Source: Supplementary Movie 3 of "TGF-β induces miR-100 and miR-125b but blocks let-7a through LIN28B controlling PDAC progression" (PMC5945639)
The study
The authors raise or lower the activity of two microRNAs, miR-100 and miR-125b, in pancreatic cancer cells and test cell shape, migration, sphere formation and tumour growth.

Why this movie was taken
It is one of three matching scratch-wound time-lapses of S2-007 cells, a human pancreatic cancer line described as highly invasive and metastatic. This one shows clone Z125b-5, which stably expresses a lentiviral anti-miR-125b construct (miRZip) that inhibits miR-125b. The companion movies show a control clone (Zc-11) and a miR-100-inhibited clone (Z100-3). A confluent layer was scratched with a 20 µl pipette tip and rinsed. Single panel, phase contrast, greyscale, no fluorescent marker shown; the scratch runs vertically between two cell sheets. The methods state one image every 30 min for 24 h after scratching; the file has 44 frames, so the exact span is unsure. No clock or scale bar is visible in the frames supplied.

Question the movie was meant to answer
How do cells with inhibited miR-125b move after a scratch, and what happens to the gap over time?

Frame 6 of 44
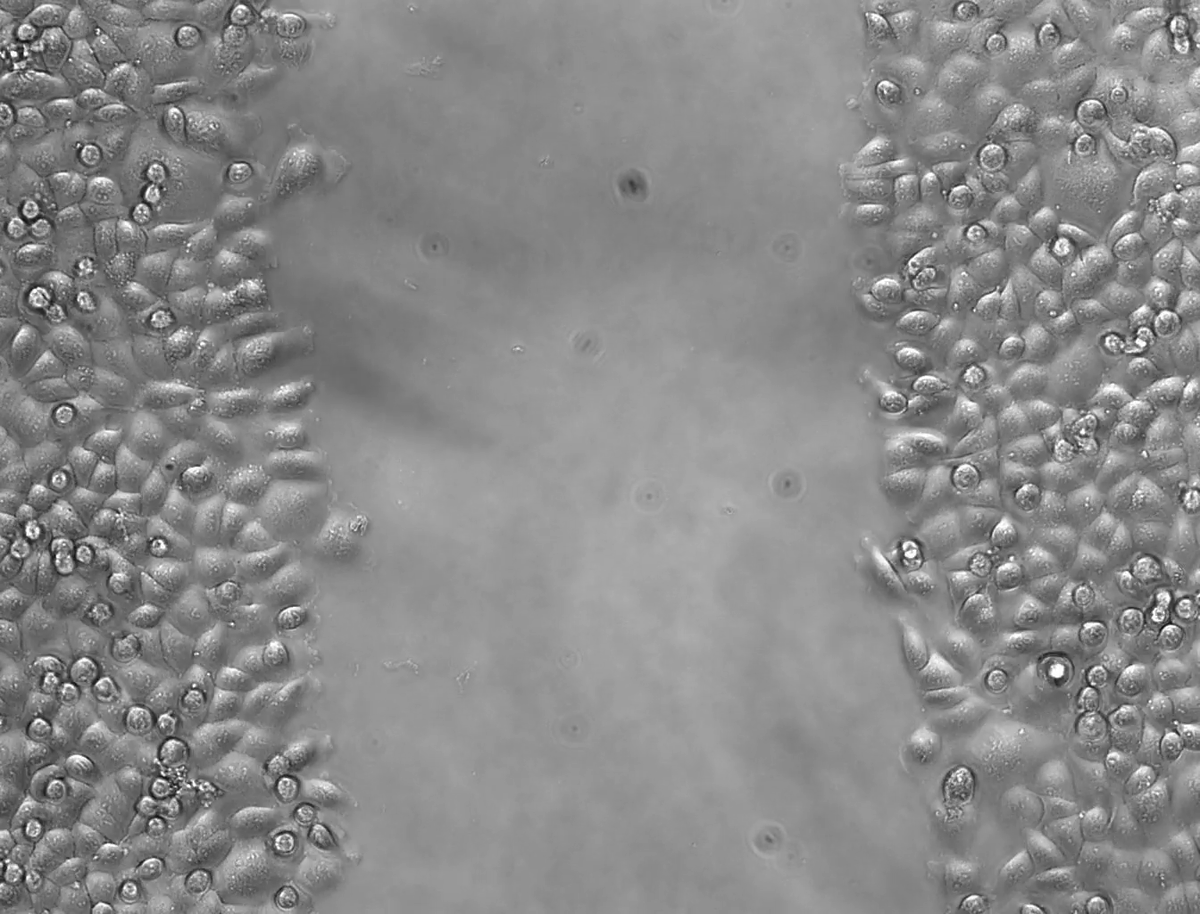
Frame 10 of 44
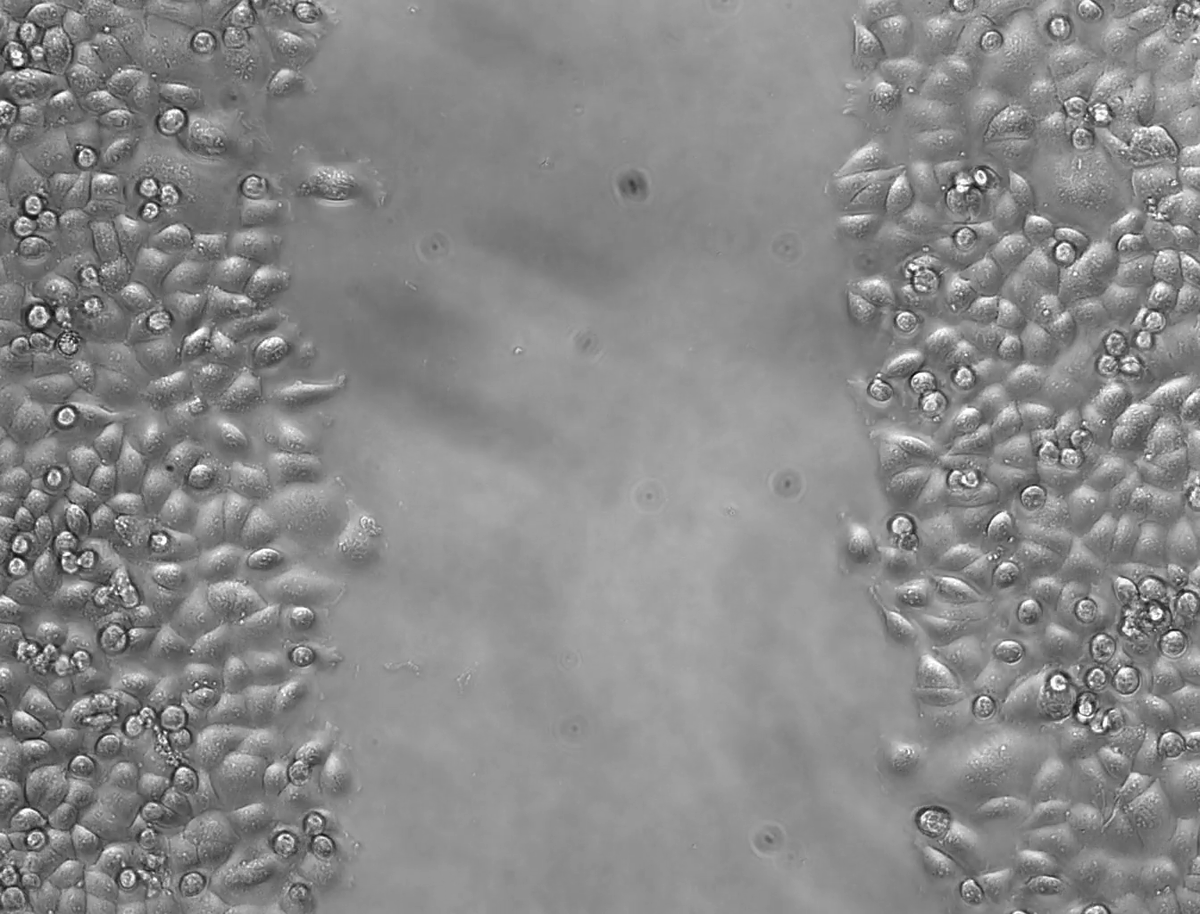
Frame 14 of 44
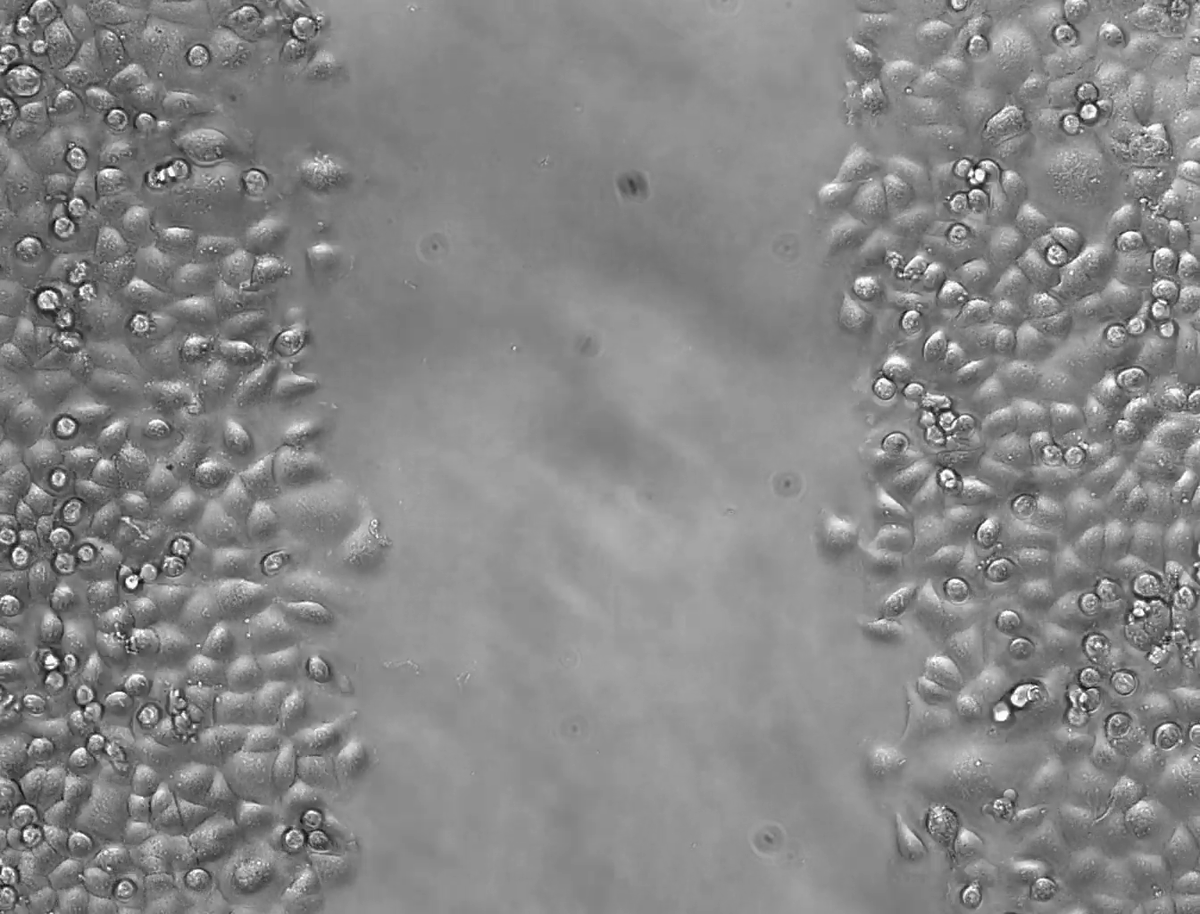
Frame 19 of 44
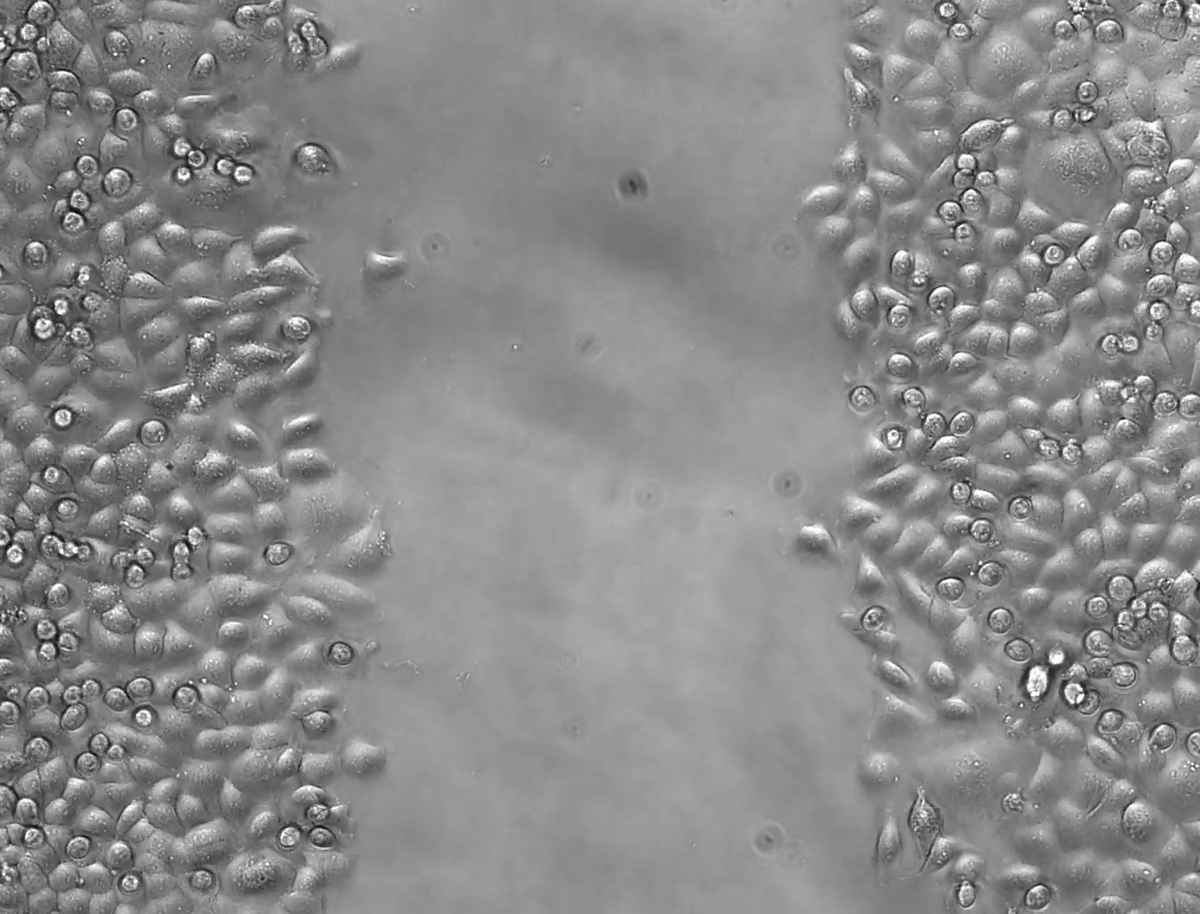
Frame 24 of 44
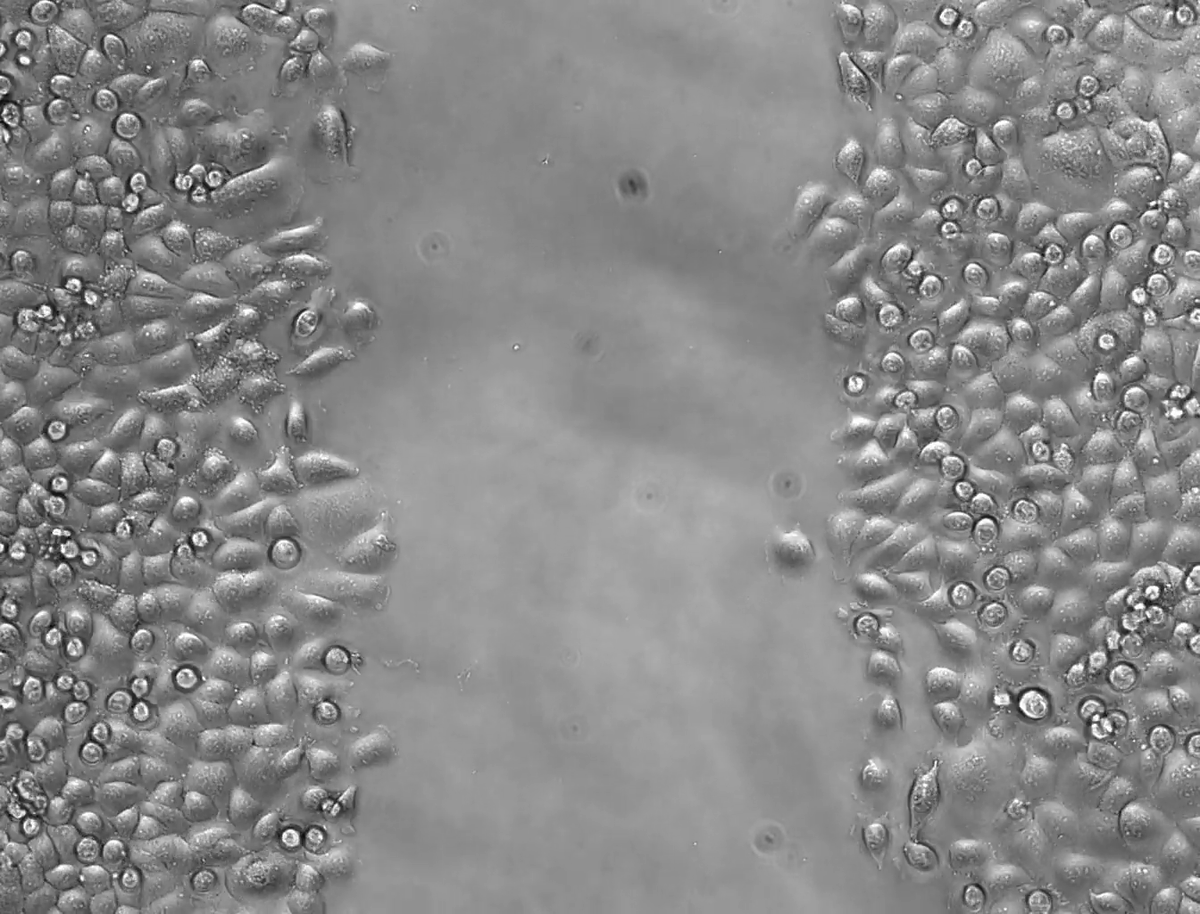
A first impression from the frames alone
One large cell appears to carry a bright body inside it and switches repeatedly between rounded and spread: possible cell-in-cell structure. Seen: a large refractile cell stays at nearly the same place throughout. A bright compact body lies on or within its outline around frames 6, 10, 12-13, 27, 31, 35-38 and 40-44. The host looks broad and mottled around frames 8-9, bright and compact or elongated for much of 14-32, spread and granular again at 36, round at 37-38, and spread around the bright body at 40-44. The notes treat this region only as a rounded cell that does not divide. Known: entosis and uptake of apoptotic bodies both occur in epithelial cancer cells, and an engulfed cell can look like a bright disc inside a vacuole with a crescent-shaped host. Inference: the host may have engulfed a neighbour or corpse, and the cargo may hinder its division or stable adhesion. Because it persists for most of the movie, a single passing apoptosis does not explain it. A corpse merely sitting on top would look similar in phase contrast.

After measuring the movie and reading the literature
Bright body often outside cell, not kept inside
A bright body that seemed to be carried inside one large pancreatic cancer cell lay beside that cell in 23 of 38 scored frames and came off again late in the movie, so it was not kept inside throughout, although a brief partial swallowing near the end cannot be ruled out.

No depth information, membrane dye or death marker exists, so true enclosure at any single frame cannot be tested. What can be tested is whether the bright body stays within the large cell. In this one cell it does not.

The pair is real. The large cell stays in place through 44 frames on a stage steady to a pixel, and alternates between rounded, elongated and flatter shapes.

A body is already beside it in frames 1-3. In 38 scorable frames its centre was outside the hand-drawn outline in 23, at the edge in 4 and over the host in 11. Requiring the whole body to clear the outline gives 22/38, and 15/38 when the outline is enlarged by 30%; frames 30, 33 and 43 pass at every size. A dark gap is clear at 30 and 33.

Some measurements go the other way. Most outside frames are early: 18 of 20 scored up to frame 25, but only 5 of 18 from frame 27. Frames 36-42 are seven in a row with no clear exit (nine, 34-42, with 30% larger outlines), with crescent-like host shapes, and the gap is weak or absent at 35 and 43. So persistent enclosure is contradicted, but a few hours of partial wrapping is not. The control spot that stayed within its cell in 10/10 frames was mostly half as wide and is only a weak positive control.

The most likely reading (78%) is a loose or surface-attached refractile body beside or above a weakly attached cell; similar bodies surround it. Brief or abortive wrapping is 12%, several bodies 7%, persistent entosis 3%. That the body is dead, single and tethered is inferred. The idea that cargo drives rounding found no support: halo depth is 64.7 outside and 60.9 over, p=0.43, in one cell with few frames. Division was not tested, nor any link to miR-125b; switching was not scored in the two other movies.

The source paper uses the movie for gap closure only. Supplementary Fig. 5, its legend and Fig. 3 were opened, the text, supplement and review file searched, and the movie list read; none mentions engulfment. The nearest opened paper follows entosis in adherent cultures, with inner cells leaving in 4 of 13 cases; corpse tethering to epithelial cells is also known. Nothing established here is new. Interest is low.

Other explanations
1. Persistent cell-in-cell (entosis or completed engulfment) through most of the movie, about 3%. For: crescent-like host at 37-38, 40-42, 44. Against: outside in 23/38 and again at 43 after the longest overlap. Published entosis in adherent cells lasts hours per stage, but 4 of 13 inner cells exited there, so exit alone does not exclude entosis. E-cadherin is barely visible in all three clones, weak counter-evidence because E-cadherin-independent entosis is reported (abstract only).
2. Partial, abortive or brief enclosure, chiefly in frames 36-42, about 12%. For: 7-frame run and crescents. Against: no cup or vacuole resolved, body bright and sharp, outside at 43. Needs depth information; cannot be tested here.
3. Different bodies (or hosts) at one place as the main account, about 7%. For: large steps, second cluster nearby at 9-20. Against: similar size on separated frames (9.9-13.8 px), persistent debris ring 26-44. It would also refute stable engulfment.
4. Bleb or internal inclusion: against, detached with dark gap at 30 and 33.
5. Drift or splice artefact: rejected, fixed spot and no frame-difference spike.
Claimed effect of cargo on rounding: not supported. Halo depth outside against over: 64.7 (n=23) against 60.9 (n=11), permutation p=0.43; in 14-35, 70.6 (n=14) against 72.5 (n=4), p=0.73; in 27-44, 66.6 (n=5) against 62.4 (n=10), p=0.59. Small numbers from one cell, serially dependent, so a null only. Effect on division: untested.

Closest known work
Nearest opened: PMC5624876, time-lapse of entosis in adherent A431 and MCF7 cells. Same: two-cell structures in carcinoma monolayers, rounding and flattening host, inner cell exit in 4 of 13. Differs: enclosure shown by microscopy in depth; here the body is outside in 23/38 frames. Nothing established is left as new; only the untested possibility of brief wrapping in one cell.
PMC3728300 (opened): apoptotic cells tether to epithelial cells as a step separable from uptake; nearest to the favoured reading. Differs: short fixed assay, no time-lapse of one pair.
PMC5505699 (opened): mitotic entosis, partial structures; differs in confocal proof.
PMC7563411 (opened): review; inner cells can leave; crescent nucleus and vacuole as criteria, neither resolved here.
PMC7452867 (opened): entosis in pancreatic cancer tissue, median 0.12 per ten fields; fixed tissue.
PMC6695441 (opened): non-professional phagocytosis in normal cell lines; uptake rather than contact.
PMC13522565 (opened): zebrafish epithelium moves and engulfs corpses, E-cadherin dependent; different tissue and resolution.
PMC10787830 (abstract only): E-cadherin-independent entosis.

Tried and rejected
Drift and repeated frames: none. Outline-size error: centre test keeps 19/38 outside, whole-body test 15/38, at +30%. Dark-gap test: supports outside at 30 and 33, not clearly at 35 and 43. Control spot as positive control: 10/10 within, but mostly half the width, so only a weak control. Body position against rounding: no difference, p=0.43-0.73. Bright-blob counts per clone (25-111 here, 0-16 control, 6-40 miR-100 clone): rejected as a comparison because exposure differs. miR-100 clone, one large cell, frames 9-24: satellites touch, none clearly within. Searches on miR-125b with entosis or engulfment, repeated exit and failed efferocytosis: no matching report in what was searched. No effect of miR-125b is claimed.

